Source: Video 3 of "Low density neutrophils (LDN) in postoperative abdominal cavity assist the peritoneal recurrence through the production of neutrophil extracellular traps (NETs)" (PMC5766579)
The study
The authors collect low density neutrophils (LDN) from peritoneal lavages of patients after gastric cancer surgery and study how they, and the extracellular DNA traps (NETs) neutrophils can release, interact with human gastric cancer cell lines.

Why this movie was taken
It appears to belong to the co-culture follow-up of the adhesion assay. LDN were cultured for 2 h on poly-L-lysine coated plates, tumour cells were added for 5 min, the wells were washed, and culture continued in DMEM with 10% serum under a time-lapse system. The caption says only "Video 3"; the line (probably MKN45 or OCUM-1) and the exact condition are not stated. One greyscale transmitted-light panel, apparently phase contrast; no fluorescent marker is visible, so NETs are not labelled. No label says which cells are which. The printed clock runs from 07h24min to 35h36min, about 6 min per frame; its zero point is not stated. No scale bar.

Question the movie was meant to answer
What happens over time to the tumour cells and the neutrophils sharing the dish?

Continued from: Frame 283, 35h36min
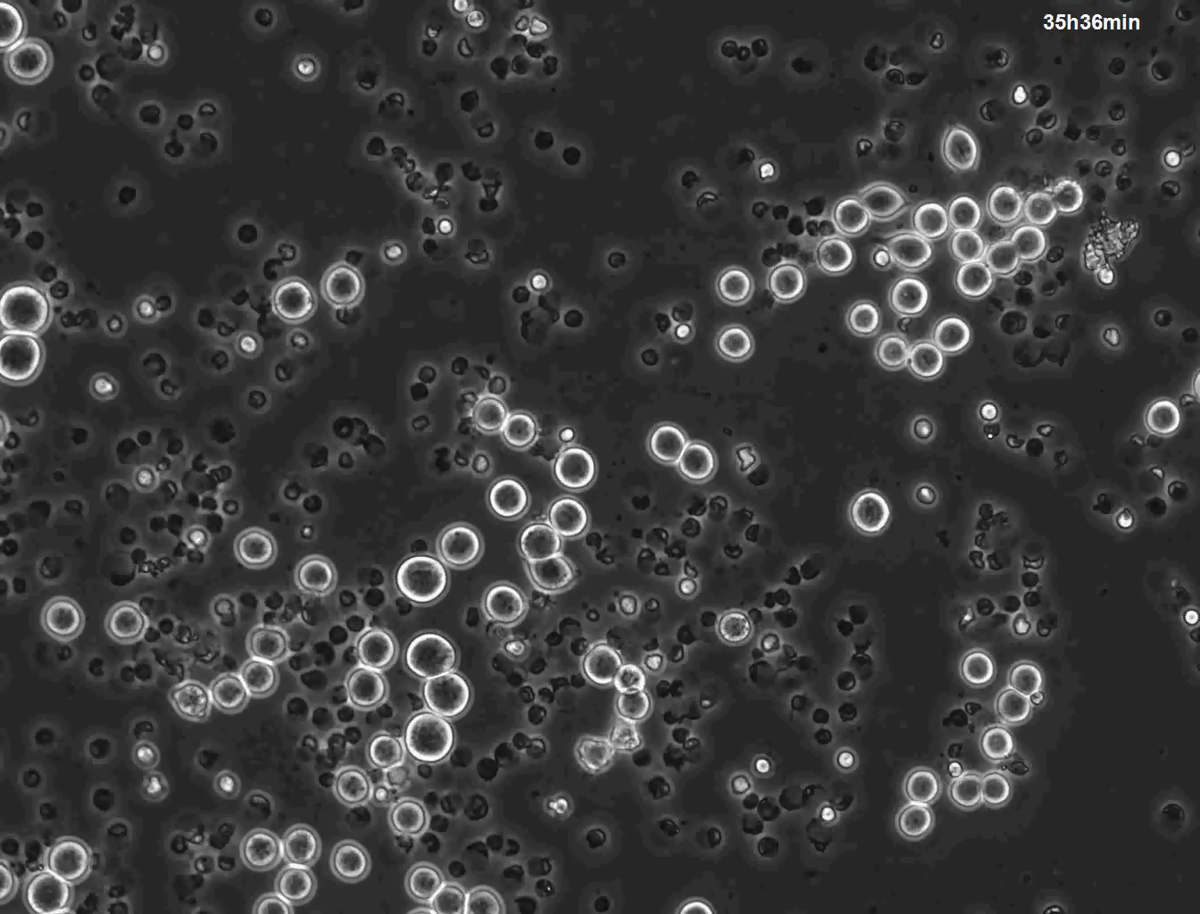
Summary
Two populations with opposite fates share this dish. The large cells, probably gastric cancer cells, cycle repeatedly; the small, compact cells, probably low density neutrophils, never visibly multiply and mostly die. Tumour cells rise from about 37 at 07h24 to about 85 at 35h36 by hand count, close to one doubling a day, though traffic across the edges makes this approximate. Divisions run from 07h36 to the end, several beside neutrophils, including all three large lower-right cells between 31h24 and 32h18. Daughters often pile up and look bright and uneven for hours before spreading out. Blebbing accompanies cleavage, but whole cells also bleb and smooth within about half an hour without dividing, as at 13h12, 24h36, 29h54 and 33h24.

Tumour cells stay mostly round, spread only temporarily, and exchange neighbours: the central aggregate draws together by 23h48 and loosens by 25h42. Weak adhesion competing with contraction probably explains this. Neutrophils go dark one by one from the first hours, without a single wave: roughly 430 are refractile at the start, 290 at 19h24, 210 at 23h30, 100 at 28h30 and 50 at the end. Focus changes at 13h12 and 23h36 shift these counts somewhat, but they fall between the changes too. The route of death, apoptosis with later rupture or NET release, cannot be told.

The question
The movie answers partly. It clearly shows fate: tumour cells survive and roughly double beside neutrophils, while most neutrophils die (compare 07h24, 19h42, 28h30 and 35h36). I saw no tumour cell unmistakably lysed or engulfed, although two rough cells at the end remain unresolved. Pairs separating and cells changing groups argue against lasting rigid capture.

The movie does not show whether neutrophils or NETs capture tumour cells, help them grow or slow them. It has no NET-digested control, NETs and cell identities are unlabelled, and it starts at 07h24, after any early attachment. In a companion movie with no small cells visible (condition unlabelled), similar cells also about double in 23.5 h, so growth at this rate does not seem to need neutrophils. Growth despite neutrophils is shown; growth because of them is not.

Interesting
1. Some large cells appear not to divide. A granular cell right of centre stays single and almost fixed throughout, and an isolated smooth cell farther right also stays single. They could be arrested, slow-cycling or, for the granular one, another cell type. Persistence is fairly certain, cause unknown. Test with FUCCI reporters and epithelial and leukocyte markers.

2. Neutrophils die asynchronously over more than a day, and many remnants stay in place through 35h36, while a few small cells still crawl, as at 30h06 to 31h00. Survival may vary between LDN subsets, and clearance seems poor even though a granular, phagocyte-like cell roams early and carries small cells along at 19h00. The death pattern is fairly certain; poly-L-lysine or DNA may hold the remnants. Test with annexin V, a membrane-impermeant DNA dye, DNase, and added macrophages.

3. Tumour cells repeatedly spread into spindles and round up, as at 13h54, 28h30 and 35h36. The companion movie without small cells shows spindles too, so neutrophil proteases are not needed; poor stable matrix adhesion is likelier. Reversibility is clear, mechanism a guess. Test on fibronectin and with integrin or myosin inhibitors.

